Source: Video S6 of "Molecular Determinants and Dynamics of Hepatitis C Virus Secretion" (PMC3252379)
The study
The authors combine an RNAi analysis of host factors for the release of infectious hepatitis C virus (HCV) with live imaging of the viral core (capsid) protein in Huh-7.5 human hepatoma cells. Core carries a small tetracysteine tag (TC-core) that binds the fluorescent biarsenical dye ReAsH.

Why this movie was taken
It is part of a test of whether TC-core movement depends on microtubules. Cells were electroporated with TC-core HCV RNA, stained at 72 h with ReAsH (core) and TubulinTracker Green (microtubules), and treated with 8 µg/mL nocodazole, a microtubule-depolymerising drug, immediately before imaging. Untreated and DMSO-treated cells, not shown here, were the comparisons. This is a single greyscale panel, most likely the ReAsH channel only; bright spots would then be TC-core signal. Spinning disk confocal, 100× objective, 200 ms exposures every 2 s; the printed clock runs from 0 to about 190 s. The paper notes that biarsenical dye signal photobleaches quickly. No scale bar is visible in the frames supplied.

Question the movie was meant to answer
How do TC-core puncta behave over time in the presence of nocodazole?

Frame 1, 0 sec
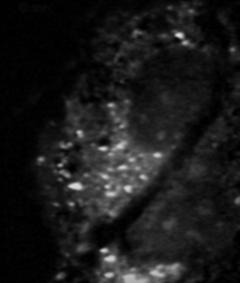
These Huh-7.5 hepatoma cells are replicating HCV and making its capsid protein, core, seen here as ReAsH-bound TC-core. From other work, core matures at the ER and gathers on lipid droplets. Nucleocapsids then bud into the ER and acquire envelope, and virions leave through the secretory pathway. Vesicles on that route are commonly hauled along microtubules by kinesin and dynein, so some small core puncta may be virus-carrying transport vesicles, while larger deposits are more likely core held at droplets or the ER. Nocodazole binds free tubulin and stops microtubules regrowing, so it tests whether puncta need these tracks to travel.

At the start, the central cell holds dozens of TC-core puncta, densest in the cytoplasm beside a large, dim oval that is probably its nucleus. Sizes range from faint dots to large, elongated deposits, consistent with a mixed core population. Some puncta border dark, rounded voids, which may be lipid droplets, though no droplet marker is shown. A neighbouring cell across the dark gap has its own bright cluster, so it too probably expresses core. Diffuse cytoplasmic signal may mix dispersed core with nonspecific dye. One frame cannot reveal motion, and without the tubulin channel, how far microtubules have already disassembled is unknown.

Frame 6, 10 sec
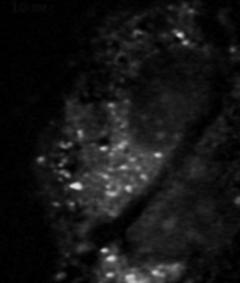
The core puncta stay put: nearly every one in the central cell, and those in the neighbour's cluster, can be matched to the same place ten seconds later, with only slight jostling. No sustained run is evident. This fits a loss of usable microtubule tracks, but it also fits anchored core. From other work, large core-coated lipid droplets are immobile even without drug, whereas small droplet-free puncta travel along microtubules (PMC3197604). Both kinds may be present here, and ten seconds of one treated cell cannot separate them.

Anchoring gains some support from the curved deposit low in the cytoplasmic cluster, which keeps its arc around a small, darker centre, as core coating a droplet might. The large, elongated deposit at the cell's outer side does change: its outward end loses about a third of its signal while the rest stays bright. It may be two touching deposits, one of which is bleaching or slipping out of focus. Slight local wobble elsewhere probably reflects thermal motion and cytoplasmic stirring. The modest dimming, roughly a fifth of the diffuse cytoplasmic signal, is more likely ReAsH bleaching than core leaving the cell.

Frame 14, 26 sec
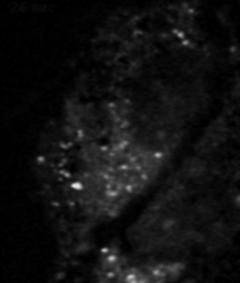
The core puncta remain tethered or confined. Over these 16 seconds the bright deposits in the central cell keep their places relative to one another, and so do those in the neighbour. The arc of core around its dark centre and the punctum against the rounded void also persist, as expected if core is held on droplet surfaces or adjoining ER.

Not everything is rigid. One faint punctum in the cytoplasm beside the probable nucleus shuffles to and fro from frame to frame, by less than its own width, and returns each time. It behaves like a small object loose in a tight cage, perhaps a vesicle, rather than one fixed to a droplet. The large outer deposit also shortens as its outward end fades, leaving a compact spot.

Timing matters for the drug interpretation. In other cells, nocodazole takes a few minutes to break up the trans-Golgi network and dissolve spindle microtubules (PMC4061085), and stable microtubules resist longer. If imaging began very soon after addition, some tracks may still exist, so part of this stillness probably reflects anchoring rather than track loss.

The diffuse cytoplasmic signal fades along with most puncta. Core dispersing from puncta should instead have raised it, so bleaching remains the better explanation.

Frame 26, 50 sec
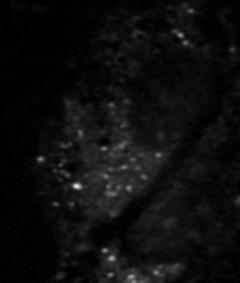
Most core puncta are still held in place at 50 seconds. The large deposits, the punctum at the edge of the probable nucleus and the neighbour's cluster all keep their positions, mostly to within a small fraction of their own width. Attachment to lipid droplets or ER would explain this. So would caging: a vesicle that has lost its track need not drift away if the crowded cytoplasm hems it in. The faint punctum beside the probable nucleus shows that caging does occur here, as it goes on jittering about one site without escaping.

Small puncta beside the dark voids at the cell's outer side look regrouped, but they change in relative brightness more than in position, and most return to the same spots. Droplets or ER jostling, or slight focal change, could cause this; several puncta across the cell brighten together briefly around 36 to 44 seconds, which favours focus. The core arc now looks more like separate beads around its centre, suggesting patchy core on a droplet, although fading may simply be exposing existing gaps.

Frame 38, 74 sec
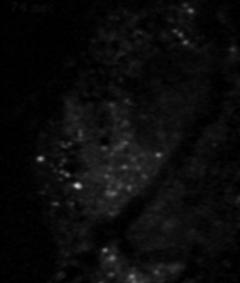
The core puncta remain confined: by 74 seconds, every deposit bright enough to follow in the central cell, and the main ones in the neighbour, still sits where it did 24 seconds earlier. No run appears even as time under nocodazole lengthens. That fits both anchoring and progressive track loss, and this cell alone cannot apportion them.

The new information is in the uneven fading. The smaller deposit at the cell's outermost edge has not dimmed at all since the start, while the diffuse cytoplasmic signal has lost about 60% and the inner bead of the core arc about two-thirds. The punctum beside the probable nucleus has roughly halved. Simple bleaching of one dye population should dim all by a similar fraction, so the outermost deposit may be rising into focus, may hold dye in a protective environment, or may not be tagged core at all. The larger outer deposit cannot be judged the same way, because its signal began at the display limit.

Weak puncta are dropping out of detection, so the faint, possibly mobile vesicles are now the population least well tested. Small puncta beside the outer voids again flicker and shuffle only locally.

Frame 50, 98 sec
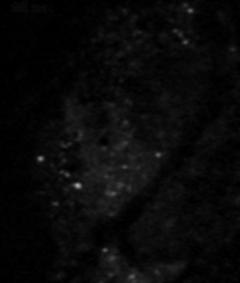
The core puncta stay confined for another 24 seconds. The bright deposits at the cell's outer side, the punctum beside the probable nucleus and the neighbour's main deposits never leave their places, and no followable punctum makes a run. Longer nocodazole exposure has neither released these deposits nor visibly redistributed them. Lipid droplet or ER attachment remains a likely reason, but this does not show that the anchoring is independent of microtubules. In other cells, ER retracts only slowly after nocodazole, and stable microtubules can outlast this interval.

The core arc briefly reads as a nearly closed ring around its dark centre early in the interval, then fades without moving. That strengthens the idea of core coating a droplet, and suggests that the earlier beaded look owed more to weak signal or focus than to core regrouping. Near the outer voids, another faint deposit curves around a small dark centre, possibly a second coated droplet.

Many cytoplasmic puncta now barely exceed the diffuse signal, which also dims, as continued ReAsH bleaching would predict. A few, including one against the inner side of the arc and another beside the probable nucleus, stand out more clearly only because their surroundings fade faster; their own signal is falling too. Faint transport vesicles could therefore go undetected.

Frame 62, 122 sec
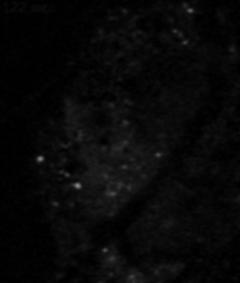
The core puncta did not visibly redistribute in these 24 seconds. The two bright deposits at the cell's outer side, the punctum beside the probable nucleus and the neighbour's main deposits keep their places, and no followable punctum makes a run. After two minutes, a freely diffusing vesicle would probably have wandered noticeably, so these deposits are more likely tethered or caged than merely stripped of their tracks.

One faint punctum in the thin cytoplasm at the cell's far end goes against the general fading. It has become about 40% brighter than it was in the first minute, while the signal around it has fallen. It does so on the spot, with no visible path of arrival. It may have risen into the focal plane, or gathered more core or dye locally; this view cannot say which.

The low core ring comes in and out of view around the same dark centre, as expected of a fixed structure near the detection limit, perhaps a core-coated droplet. Fading elsewhere continues without puncta leaving, consistent with ReAsH bleaching, and further limits what can be said about faint vesicles.

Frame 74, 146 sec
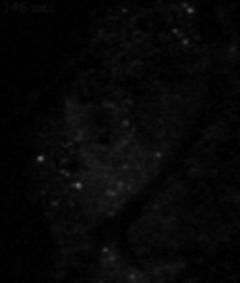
The core puncta remain held in place, with no visible redistribution over these 24 seconds. The two bright deposits at the cell's outer side, the punctum beside the probable nucleus and the neighbour's main deposits keep their positions, and none makes a run.

The close pair beside the dark outer void holds its spacing and orientation. Independently drifting vesicles would tend to separate or tumble, so the two probably share a scaffold, such as one droplet or a patch of ER, though caging by the surrounding cytoplasm could also keep them together. In the short row at the cell's far end, the middle punctum, at first the brightest of the three, has now almost vanished, while its two neighbours stay where they were. It faded over the whole movie rather than leaving in a step, so bleaching or a slow change of focus explains it better than release.

The low core ring has now faded into scattered, weak spots at the same site, most simply through continued ReAsH bleaching. The puncta still followable are therefore a biased sample. They are those that fade most slowly, not simply those that began brightest, and they say little about small virus-carrying vesicles.

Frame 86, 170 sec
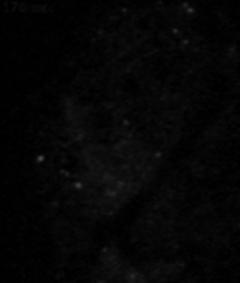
The core puncta are still confined nearly three minutes into imaging, with no run or regrouping. The two bright deposits at the cell's outer side, the close pair beside the dark void and the two remaining members of the far-end row all keep their places, so tethering or caging remains the simplest reading.

The punctum beside the probable nucleus is informative, because here the nucleus lies close to the cell margin facing the neighbour. A virus-carrying vesicle at that margin could be about to fuse with the plasma membrane, and fusion would probably remove its signal abruptly as virus escaped. Instead it stays put and dims gradually along with the other puncta and the diffuse signal, so this interval shows no sign of release there and ReAsH bleaching again explains the loss. The outermost deposit, which had resisted fading for two minutes, is now dimming as well, also without moving.

The neighbour's deposits have now sunk almost into the background, so their stillness can no longer be judged with confidence. Whether nocodazole caused the immobility still depends on the untreated and DMSO-treated cells.

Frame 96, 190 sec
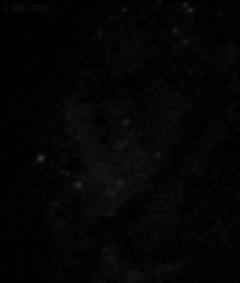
The core puncta still detectable stay confined to the end of the recording, and none makes a run. The two bright deposits at the cell's outer side and the punctum beside the probable nucleus, at the margin facing the neighbour, hold their places while dimming, with no abrupt loss to suggest release.

The survivors are compact spots, whereas the broader core ring has merged into the diffuse signal, leaving one punctum from its inner side. Some could therefore be stalled vesicles rather than droplet-bound core. Those that resisted fading longest could also be nonspecific dye or autofluorescent lysosomes, which this channel cannot exclude.

Over about 190 seconds, this cell shows local jostling but no sustained transport of followable puncta. That is what loss of microtubule tracks would predict, but anchoring and the bleaching of faint, possibly mobile puncta remain alternatives. The untreated and DMSO-treated cells, with the tubulin channel, must decide between them.

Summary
HCV core gathers on lipid droplets and ER. From other work, large core-coated droplets are immobile, while small droplet-free core puncta travel along microtubules and slow down in nocodazole (PMC3197604). Nocodazole blocks microtubule regrowth, which tests whether core puncta need those tracks.

At 0 s, the central hepatoma cell held dozens of TC-core puncta, densest beside its probable nucleus. From 0 to 26 s, nearly all kept their places, although one faint punctum beside the probable nucleus jittered within a tight cage. Through 98 and 146 s, the followable ones moved by less than their own width without a sustained run. At 190 s, the few still detectable, including two at the cell's outer side and one beside the probable nucleus, remained where they began. Some core bordered dark voids, probably as droplet-bound deposits.

Most puncta and the diffuse signal faded together, mainly through ReAsH bleaching, with no clear sign of release.

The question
In nocodazole, the TC-core puncta that can be followed stay confined, with local jostling and no sustained directed transport. The 0 and 26 s frames show this best, because many puncta can be matched; 98, 146 and 190 s extend it for a shrinking, slow-fading subset.

The movie answers the question partly. It describes the brighter puncta well, but bleaching hides faint ones. It cannot show that nocodazole caused the confinement. In the authors' whole-cell movie made apparently without the drug (Video S1), most core deposits also stay near their places, though over about a minute they typically shift roughly three times as far as here, and a few travel up to about 0.8 µm in 75 s. That difference suits a drug effect, but it compares single cells with different labelling. Anchoring to droplets or ER could give much of the same stillness, so matched untreated and DMSO-treated cells and the tubulin channel are needed.

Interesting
1. Core puncta fade unequally. The outermost deposit keeps its starting brightness for about two minutes, while the diffuse signal loses about three-quarters, and only then fades. In the row at the cell's far end, the brightest member at 0 s is almost lost by 146 s, while a fainter neighbour persists to 190 s. Dye environment, focal depth, autofluorescence or nonspecific dye could explain this. The difference is clear, its cause uncertain. Untagged-virus controls, z-stacks and a lysosome marker would test it.

2. Some puncta become distinct late, for two different reasons. Those beside the core arc and beside the probable nucleus only stand out as their surroundings fade faster. A faint one at the far end truly brightens, by about 40% between roughly 80 and 115 s, without visible travel. It could have entered focus or condensed locally. Confidence in its brightening is moderate, in movement low. Rapid volumetric imaging with a more stable label would distinguish these.

3. Core curves around small dark centres, best seen in the low arc at 0 and 26 s and as a near-complete ring at about 80 s. Patchy droplet coating is plausible, with moderate confidence, and core caps on droplets are known from other work (PMC3197604). A droplet dye and an ER marker, at higher resolution, would test it.

